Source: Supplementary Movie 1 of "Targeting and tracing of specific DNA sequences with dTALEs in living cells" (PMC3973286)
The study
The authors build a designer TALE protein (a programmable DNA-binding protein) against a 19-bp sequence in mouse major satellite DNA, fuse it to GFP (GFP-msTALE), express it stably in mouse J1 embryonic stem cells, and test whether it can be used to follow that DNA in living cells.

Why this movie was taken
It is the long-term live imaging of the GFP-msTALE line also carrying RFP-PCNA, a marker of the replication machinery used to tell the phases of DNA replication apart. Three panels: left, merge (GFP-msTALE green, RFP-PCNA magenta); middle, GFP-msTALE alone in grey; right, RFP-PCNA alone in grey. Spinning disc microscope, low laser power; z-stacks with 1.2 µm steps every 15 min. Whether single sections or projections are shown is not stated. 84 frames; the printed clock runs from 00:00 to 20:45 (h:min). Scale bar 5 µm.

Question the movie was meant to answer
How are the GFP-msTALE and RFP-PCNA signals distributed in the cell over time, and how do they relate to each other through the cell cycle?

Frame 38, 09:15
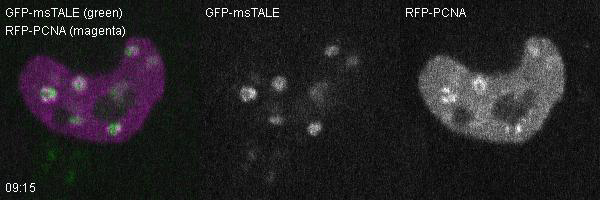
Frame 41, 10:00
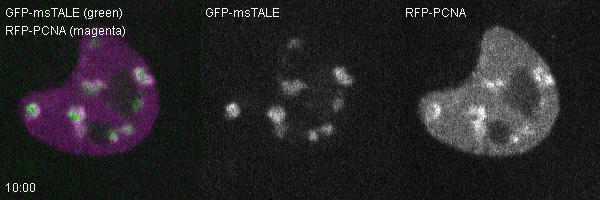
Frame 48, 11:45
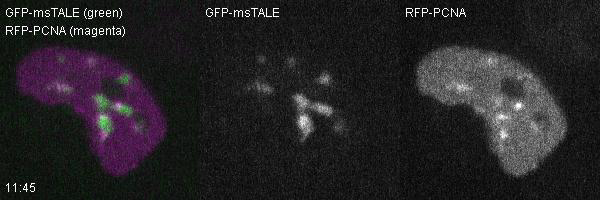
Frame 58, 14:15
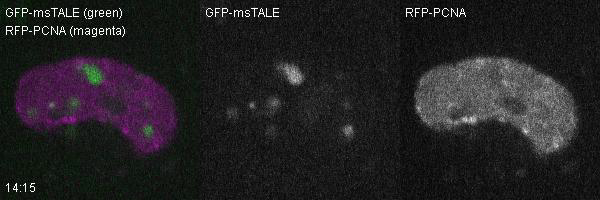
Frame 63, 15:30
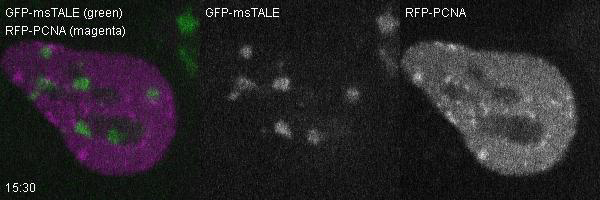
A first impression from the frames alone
Thin TALE-marked strands link chromocenters as satellite replication ends. Seen: irregular TALE-marked chromocenters are joined by thin strands at 11:15-11:30, and a separate narrow strand reaches a more distant chromocenter at 12:15. The notes record PCNA along about half of the 11:30 strand. The strands appear as PCNA is shrinking to a few sites and the nucleus is strongly bent, and they are not seen afterwards. Inference: satellite chromatin loosened by copying may be stretched between clusters by nuclear bending, or entangled satellite arrays of different chromosomes may be pulled apart or together. If so, replication would briefly make chromocenters deformable and able to exchange partners. A tilted plate-like cluster or a chance overlap could look the same.

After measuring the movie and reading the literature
Thin threads briefly link repeat-DNA clusters
In the one mouse stem cell filmed, two thin threads of repetitive centromere-flanking DNA were seen linking neighbouring clusters around the end of their copying, one pair apparently joining and one apparently parting; what makes the threads is untested.

Limits first. There is one nucleus, one movie, no z-stack and no perturbation, so no cause can be tested.

The strands are there: two, in one of one nucleus. In frames 46-47 a GFP-msTALE bridge runs from a lower-left chromocenter to a lobed hub beside the small nucleolus; in frame 50 a thinner one runs to a chromocenter on the right. In the two clear frames the signal is 72-73 against 30 (SD about 10). The frame 50 strand is about one spot wide, with a bead in its middle, so two blurred neighbours cannot make it.

One pair seems to join: apart in frame 45, linked in 46-47, touching in 48. One seems to part: a bar in 48-49, a strand in 50, a gap in 51, with distance 2.24, 2.64, 4.29, 5.97 µm. Identity across 15-min gaps is inferred.

The claim that strands mark only this stage does not hold firmly. My first search favoured frames 47-52. Repeating it at six settings, one gave 4 of 14 pairs in frames 46-52 against 3 of 191 elsewhere, a second gave 1 of 19 against 10 of 278, and four gave none there and a few elsewhere; those four probably merge the known strands into their clusters. Weaker long links appear in frames 16, 35 and 55. What remains is that the brightest long strands fall here.

Replication is ending: chromocenter PCNA falls from 1.74 to 1.35 over frames 46-50. PCNA is raised on strand 1 but hardly on strand 2, and a fixed G2 nucleus shows a drawn-out satellite array without PCNA foci. Replication loosening is possible, not shown.

Bending is not at its peak. The nucleus lengthens from 15.7 to 22.0 µm over frames 47-50, the movie's largest such change, roughly along strand 2. The small nucleolus stays in section and the two nucleoli move apart about 1.27-fold from 48 to 51, so lengthening is probably real. Yet only 1 of 8 elongation steps ends in a clear strand, strand 1 comes earlier and lies oblique, and the arm moves far more than the nucleoli. Pulling by elongation is therefore about 40% likely for strand 2; tilt of a plate-like cluster remains the main rival.

The paper describes focal patterns and late replication only; Fig. 2A shows no strand in 9 sparse time points. Satellite threads are known in early mitosis and meiotic spreads, and interphase bridges are mentioned as seen before. Left as new is a live interphase view of two such links in one cell.

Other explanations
1. Tilt or change of section through a plate-like perinucleolar cluster, about 25%. For: section area and visible chromocenters change, displayed plane unstated, 1.2 µm z-steps. Against: same small nucleolus at near-constant area through 46-52; spot-width beaded strand dark on both sides. Not decided without the stack.
2. Chance overlap or summed blur, about 5%. Against: the mid-strand bead.
3. Replication loosening as the specific cause, about 15%. For: PCNA about 1.5-fold on strand 1; timing as chromocenter PCNA falls. Against: PCNA barely raised on strand 2; chromocenters PCNA-rich for hours earlier without such clear strands; weaker links in frames 16, 35 and 55; a drawn-out GFP/DAPI array in a fixed G2 nucleus without PCNA foci (1 of 1 G2 nucleus shown).
4. Ordinary stage-independent links between touching chromocenters, about 25% (overlaps the main reading). For: weaker links at other times, G2 nucleus. Against: none elsewhere as bright and long as frames 47 and 50.
5. Entangled arrays of different chromosomes: untestable, chromosomes not marked.
6. Bridging by the TALE, <5%: low expression stated; DAPI shows the G2 array too.
7. Display or file artefact, <2%: all successive frames differ; merge and GFP panels agree, r=0.95.

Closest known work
Nearest: PMC5957525 (opened, passages): D1/HMGA1-positive major satellite threads likely joining different chromosomes, fixed early-mitotic cells; authors say bundling cannot be visualised in interphase chromocenters. Same: mouse satellite threads. Left as new: a live interphase view between chromocenters, 2 strands in 1 cell.
PMC8699862 (opened, passages): stretched major satellite fibres join meiotic bivalents in spreads; says chromatin bridges were already observed in interphase and metaphase preparations, so interphase bridges as such are not new.
PMC6382350 (opened, passages): Drosophila Prod/D1 threads in prophase and spermatocytes.
PMC6738595 (opened, passages): nuclear deformation promotes chromocenter movement and clustering, live; no thread in passages read.
PMC6949026 (opened, passages): live chromocenter replication with local transient decompaction and no large-scale movement; no strand in passages read.
PMC10716162 (opened, passages): oocyte chromocenters labelled by major satellite TALE fuse or split; fibres unfold after irradiation.
Not opened: PMC7163299, PMC12359041.

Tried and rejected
Stage exclusivity of strands: not supported; depends on search settings. Elongation as sufficient cause: rejected, 1 of 8 elongation steps ends in a clear thin strand. Peak bending: rejected, lower solidity in frames 38 and 67-69. PCNA needed on every strand: rejected for strand 2. Uniform nuclear stretch as full account: rejected by size of separation, strand 1 direction, and frame 52. Opening-based neck count: not specific. Could not run: 3D continuity, second cell, replication or actomyosin perturbation.

